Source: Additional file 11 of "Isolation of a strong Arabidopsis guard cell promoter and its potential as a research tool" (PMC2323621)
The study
The authors look for a promoter that drives genes in guard cells, the paired cells that form each stomatal pore on the leaf surface, and test its uses, including expressing a calcium reporter for imaging in whole plants.

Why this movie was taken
It is one of two examples of calcium imaging in leaves of intact Arabidopsis plants (Columbia) carrying pGC1::YC3.60, with no calcium-changing treatment described. YC3.60 (yellow cameleon) is a FRET calcium sensor expressed mainly in mature guard cells. A leaf is glued to a cover glass and imaged by wide-field epifluorescence. The single panel appears to be a pseudo-coloured YFP/CFP emission ratio image: in the paper's matching figure, orange-yellow means higher calcium and blue lower; the meaning of white is not stated. Playback is 30 times faster than real time; frame interval and scale are not given. Whether only the roots or the whole plant was under water is not stated for this movie.

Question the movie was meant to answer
How does calcium behave over time in guard cells of an intact, untreated plant, and how do individual guard cells compare with each other?

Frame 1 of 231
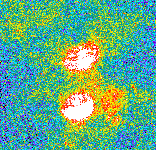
Two stomata sit in the epidermis of a living leaf, each a pair of guard cells around a pore, and the guard cells stand out because the pGC1 promoter drives the cameleon mainly there. When cytosolic calcium binds the sensor's calmodulin, the protein folds, energy transfer from CFP to YFP increases and the YFP/CFP ratio rises. Guard cells open the pore by taking up potassium and anions and swelling. In other work, raised calcium activates anion channels and inhibits potassium uptake, favouring closure, and guard cells can also produce repeated calcium transients without an added stimulus. This movie asks whether such transients arise in an intact, untreated plant, and whether neighbouring cells share them.

At the start, the guard cells already differ. In both stomata the lower cell of the pair reads more uniformly at what is probably the top of the ratio scale, while its sister is patchier and lower, most clearly in the lower stoma. That suggests unequal calcium between sisters, though sensor level or focus could contribute, and one frame cannot separate a transient from a steady high level. A fainter patch beside the lower stoma may be another, out-of-focus stoma. The speckled surroundings contain little sensor, so their ratio says little about calcium.

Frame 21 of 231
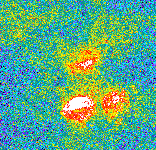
The guard cells are producing calcium transients without any described treatment, each on its own schedule. In the lower stoma, the sister facing the upper stoma first drops in YFP/CFP ratio, then climbs abruptly to the top of the scale and stays there. Its partner stays high, so the two overlap for a while, then the partner falls and the pair's original asymmetry is reversed. That swap makes fixed differences in sensor level or focus a poor explanation for the earlier inequality.

Both cells of the upper stoma only fall: the initially lower sister drops steeply first, the other several frames later. In the fainter patch both halves rise, supporting its identity as a third stoma with two guard cells. Its lower half peaks first and is nearly back to its starting ratio by the current frame, while the upper half stays raised. Opposite changes in neighbours argue against a shared lamp or focus drift.

Rises probably reflect calcium entry through plasma-membrane channels, release from stores, or both; falls reflect pumps and exchangers clearing it. Mature guard cells of most seed plants generally lack functional plasmodesmata to neighbouring epidermal cells (PMC9917297), which may help each stoma act independently; the wall between sisters is less settled.

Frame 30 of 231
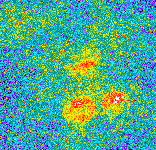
The guard cells are now mostly clearing calcium, but the recovery stalls in one cell. In the lower stoma, the sister that had just spiked loses most of its high YFP/CFP ratio abruptly, briefly meets its partner's level, then levels off at an intermediate ratio with a slight rebound. Its partner keeps falling, so a gap between them has reopened by the current frame. Pumps and exchangers in the plasma membrane, vacuole and ER probably remove calcium quickly once influx or release stops; the plateau suggests that some entry or release then resumed and balanced them. Because the spike was at the top of the scale, its true peak and the start of its fall are hidden.

The upper stoma keeps declining in both sisters without a new transient. In the third stoma, the upper part stays high and begins to ease only at the end, while the lower part fades, probably two sisters behaving differently. Bleaching of YFP could contribute to the slow shared decline, but not easily to the abrupt drop or this persistence. The residual high patches may mark thicker cytoplasm, perhaps near the nucleus, rather than local calcium release.

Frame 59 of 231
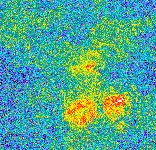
The lower stoma has nearly completed its recovery, and its two sisters now almost match. They do not get there together. The cell that spiked loses its last top-of-scale patches early in the interval, then holds slightly above its partner and drops to near the same moderate YFP/CFP ratio only shortly before the current frame. Meanwhile the partner makes one small, brief rise that its sister does not share. Similar ratios at the end need not mean that the sisters are coupled; each may simply have returned to a resting level where calcium entry and removal balance.

In the upper stoma the lower sister fades further, while the other is already low and stays there.

The third stoma behaves differently: its upper guard cell keeps a high ratio, peaks once more late in the interval and is easing by the current frame, while its lower sister stays low throughout. The upper cell's prolonged elevation, outlasting the neighbour's spike, probably reflects continued calcium influx or release, or slower removal. A persistent sensor or focus difference remains possible, but the late peak fits it poorly, and simultaneous decline elsewhere argues against uniform bleaching as the main cause of these differences.

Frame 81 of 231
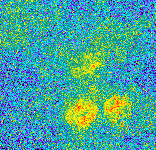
The lower stoma fires again, this time in the other sister. The guard cell farther from the upper stoma rises over a few frames from a moderate YFP/CFP ratio, with patches at the top of the scale, then drops back almost as fast, ending near its partner's level. Its elevation is much briefer than the partner's earlier one. The partner shows no matching spike, so the balance in the last note was a pause between transients, and the sisters' match does not reflect calcium coupling.

In other work, hyperpolarisation opens calcium channels in the guard-cell plasma membrane, and raised cytosolic calcium reduces their activity (PMC7312177). Here, a short burst of entry, perhaps with store release, probably ended as the membrane depolarised or the channels inactivated, letting pumps and exchangers clear the calcium.

In the third stoma, the upper guard cell gradually loses its top-of-scale signal, so a fixed sensor difference now explains its long elevation poorly; slower removal or tapering influx fits better. The upper stoma stays low overall, but each sister makes one small, short rise, the upper one first and the lower one about ten frames later, so these sisters too can act separately.

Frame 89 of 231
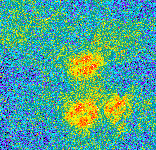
The upper stoma has switched from its long decline to a new calcium rise, and this time both sisters take part. Its guard cells stay low for most of the interval, then their YFP/CFP ratio climbs slightly and rises steeply by the current frame, still mostly short of the top of the scale. The lower stoma brightens only slightly at the end and the third changes little, so a field-wide lamp or focus shift is an unlikely main cause.

The near-simultaneous rise contrasts with the lower stoma's out-of-step sisters. Without plasmodesmata, the two cells could still share a trigger, such as a change in the ions of the wall space around them, that opens calcium channels in both. Chance timing, or out-of-focus light from one sister spilling over the other, could also produce this match. The fast onset after a quiet period suggests renewed calcium entry or store release rather than slowed removal.

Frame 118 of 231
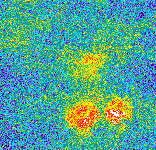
The lower stoma now fires in both guard cells, slightly out of step. The sister facing the upper stoma makes a short, incomplete rise, then climbs in earnest; its partner follows several frames later, and both reach the top of the YFP/CFP scale together. The first to rise is then the first to fall, while its partner stays at the top a little longer before dropping too. This order argues against light spillover and suggests that each cell runs its own cycle of calcium entry or release, followed by clearance. A shared trigger may bring their timing closer, but the earlier solo spikes show it is not obligatory.

The upper stoma peaks early and recovers, its lower sister ahead of the other, which also makes a brief extra rise near the end. The third stoma's lower guard cell creeps up, then rises sharply just before the current frame, its clearest transient since the opening of the movie, while its sister rises much less. The sequence across the three stomata could reflect a signal spreading through the wall space, but independent oscillators could produce it by chance.

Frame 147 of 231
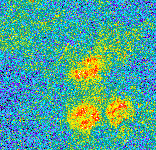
The guard cells are repeating their calcium transients, but the order has changed. The third stoma's lower cell loses its high YFP/CFP ratio quickly, rebounds slightly and settles low, leaving its sister the higher of the two again. The lower stoma then fires before it has fully recovered: this time its lower sister leads and the one facing the upper stoma peaks a few frames later and less strongly. Both have eased by mid-interval. The facing sister then fires again alone, in a spike only a few frames long, while its partner stays at a moderate ratio. The pair can therefore swap leader, and one cell can repeat without the other.

The upper stoma stays low until late in the interval, when both sisters rise within a few frames of each other, the upper one slightly ahead, their second joint rise.

Last time the upper stoma led; now the lower stoma fires twice before it. That weakens the idea of a signal always spreading from the upper stoma and favours separate oscillators. Repeated pairing within the upper stoma makes chance a less likely explanation and hints at a shared trigger, although these blurred cells may also spill light onto each other.

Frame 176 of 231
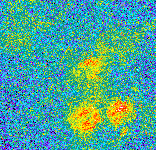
The upper stoma's second joint calcium transient ends unequally. Both sisters peak together early in the interval. The lower sister's YFP/CFP ratio then falls steadily and, apart from a small late bump, is low again, but the upper sister stays raised and uneven for most of the interval. The lower sister also recovered first last time, so the two cells may share a trigger but clear calcium, or stop its entry, on their own schedules.

As the upper stoma's lower sister falls, the lower stoma spikes briefly, almost entirely in the sister facing it; the partner's rise is so slight that spilled light could explain it. These opposite changes make a focus shift a poor explanation. The rise is steep and the fall slower, so a short burst of calcium entry or release probably stops while clearance goes on. The third stoma's upper cell then rises modestly late in the interval, with only patches at the top of the scale, while its sister changes little.

The facing sister's spike again comes shortly after an upper-stoma rise. That leaves a local link between neighbours possible, but this same cell also fired alone before, so independent oscillators remain sufficient.

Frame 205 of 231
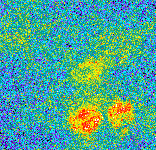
The third stoma's upper guard cell fires again soon after its last rise. Its YFP/CFP ratio first eases, holds at an intermediate level, then jumps to the top of the scale over much of the cell, stays there briefly and is falling by the current frame. Its sister shows at most a weak rise, so the burst of calcium entry or store release is probably confined largely to one cell. Starting from a partly raised level suggests that complete recovery is not needed before the next transient.

The upper stoma's upper sister also acts alone. It dips low, rises quickly, stays raised, dips and rises a second time before fading, while its own sister remains low. The pair that had risen together twice is therefore not obliged to do so.

The lower stoma's two guard cells creep upward together across the second half of the interval without a spike, a small gain that continues as the other active cells fall. A slow shift in the balance of entry and clearance would fit, though a local focus change could produce so small a rise.

Each active cell here follows its own course, which fits independent oscillators better than one signal passing along a fixed path.

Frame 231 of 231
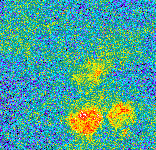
The upper stoma fires again in both sisters, in a shorter transient about as high as its first joint one. The lower sister's YFP/CFP ratio climbs first, pauses and then jumps; the upper sister joins at the jump, falls first and is low while its partner is still recovering. In the earlier joint transients the lower sister recovered first, so neither cell has a fixed role. Only small patches reach the top of the scale, mostly in the lower sister.

The lower stoma's sister facing the upper stoma rises nearly alone, holds a raised ratio for about ten frames and then eases, while its partner stays almost level. Renewed calcium entry or store release in that cell probably outpaces clearance for a time. The third stoma's upper cell rebounds, holds, then declines, so its transient had not ended.

The third stoma's cell falls while the upper stoma fires, again arguing against a focus or lamp shift. Across the movie, guard cells without a described treatment produce repeated transients that vary in size, duration and order, sometimes shared by sisters, sometimes not. Mounting and excitation light could still contribute, and without a visible pore change their effect on aperture is unknown.

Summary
Guard cells in this leaf raise and clear cytosolic calcium repeatedly without a described treatment. Calcium probably enters through plasma-membrane channels, leaves stores, or both, and pumps and exchangers then remove it; the YFP/CFP ratio reports the balance but not the route. In other work on Arabidopsis guard cells, spontaneous oscillations start from wall-space calcium and are sustained by ER release and refilling (PMC13150291). With no frame interval given, times are frame numbers.

The upper and lower stomata start high (frame 1). By frame 21 the lower stoma's sisters have swapped which is higher; by 59 they nearly match, while the upper stoma has fallen low. The lower stoma's far sister spikes alone near 70. The upper stoma's sisters rise together near 89, 147 and 224, but its upper sister also rises alone around 181-199. The lower stoma's sisters fire in overlapping succession around 100-112 and 125-131; the facing sister then fires almost alone near 140, 155 and 218-227. In the third stoma, both sisters rise early (7-14), the lower cell again near 118, and the upper cell most strongly near 198.

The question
The movie partly answers it. Calcium in untreated guard cells is not steady: it shows repeated transients of varying size, duration and spacing. Individual cells can act alone (lower stoma, 70 and 140; upper stoma, 181-199; third stoma, 198), but sisters can also rise together (upper stoma, 89, 147 and 224). Neighbouring stomata change in opposite directions (221-226), so no common rhythm is evident and a focus or lamp shift is an unlikely main cause.

Three stomata in one leaf cannot show how typical this is. The saturated scale hides early peaks, the ratio is uncalibrated, and mounting or excitation light may have contributed, so "untreated" does not mean undisturbed. Nor do transients imply closure: a published model has spontaneous rises without abscisic acid failing to activate S-type anion channels (PMC4507714).

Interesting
1. Sister coupling seems to differ between stomata. After slow trends are removed, the upper stoma's sisters correlate at about 0.7 with almost no lag, the lower stoma's at about 0.6 with the facing sister usually some five frames ahead, and the third's at about 0.2, no better than chance. Light spilling between the blurred upper sisters could inflate their match. Sisters may share a wall-space trigger without being obliged to follow it. Confidence is moderate for the pattern, low for the cause. Cross-correlate many pairs, then ablate one sister or buffer wall-space calcium.

2. The upper and lower stomata begin high and later fire from lower levels (frames 1-59). This could be recovery from mounting or a response to light onset; blue light can release ER calcium in guard cells (PMC13150291). The companion movie shows no such strong shared starting decline, so it is not an inevitable result of the set-up. Confidence is moderate for the decline, low for its cause, since bleaching could contribute. Vary resting time and light dose, and use a calcium-insensitive FRET control.

3. Some cells rise again before full recovery (lower stoma, 118-131; third stoma, 187-220). Channel reactivation, rather than complete clearance, may set the timing. Confidence is moderate for the pattern, low for the mechanism. Image calcium and membrane potential together while blocking channels or pumps, and measure aperture.

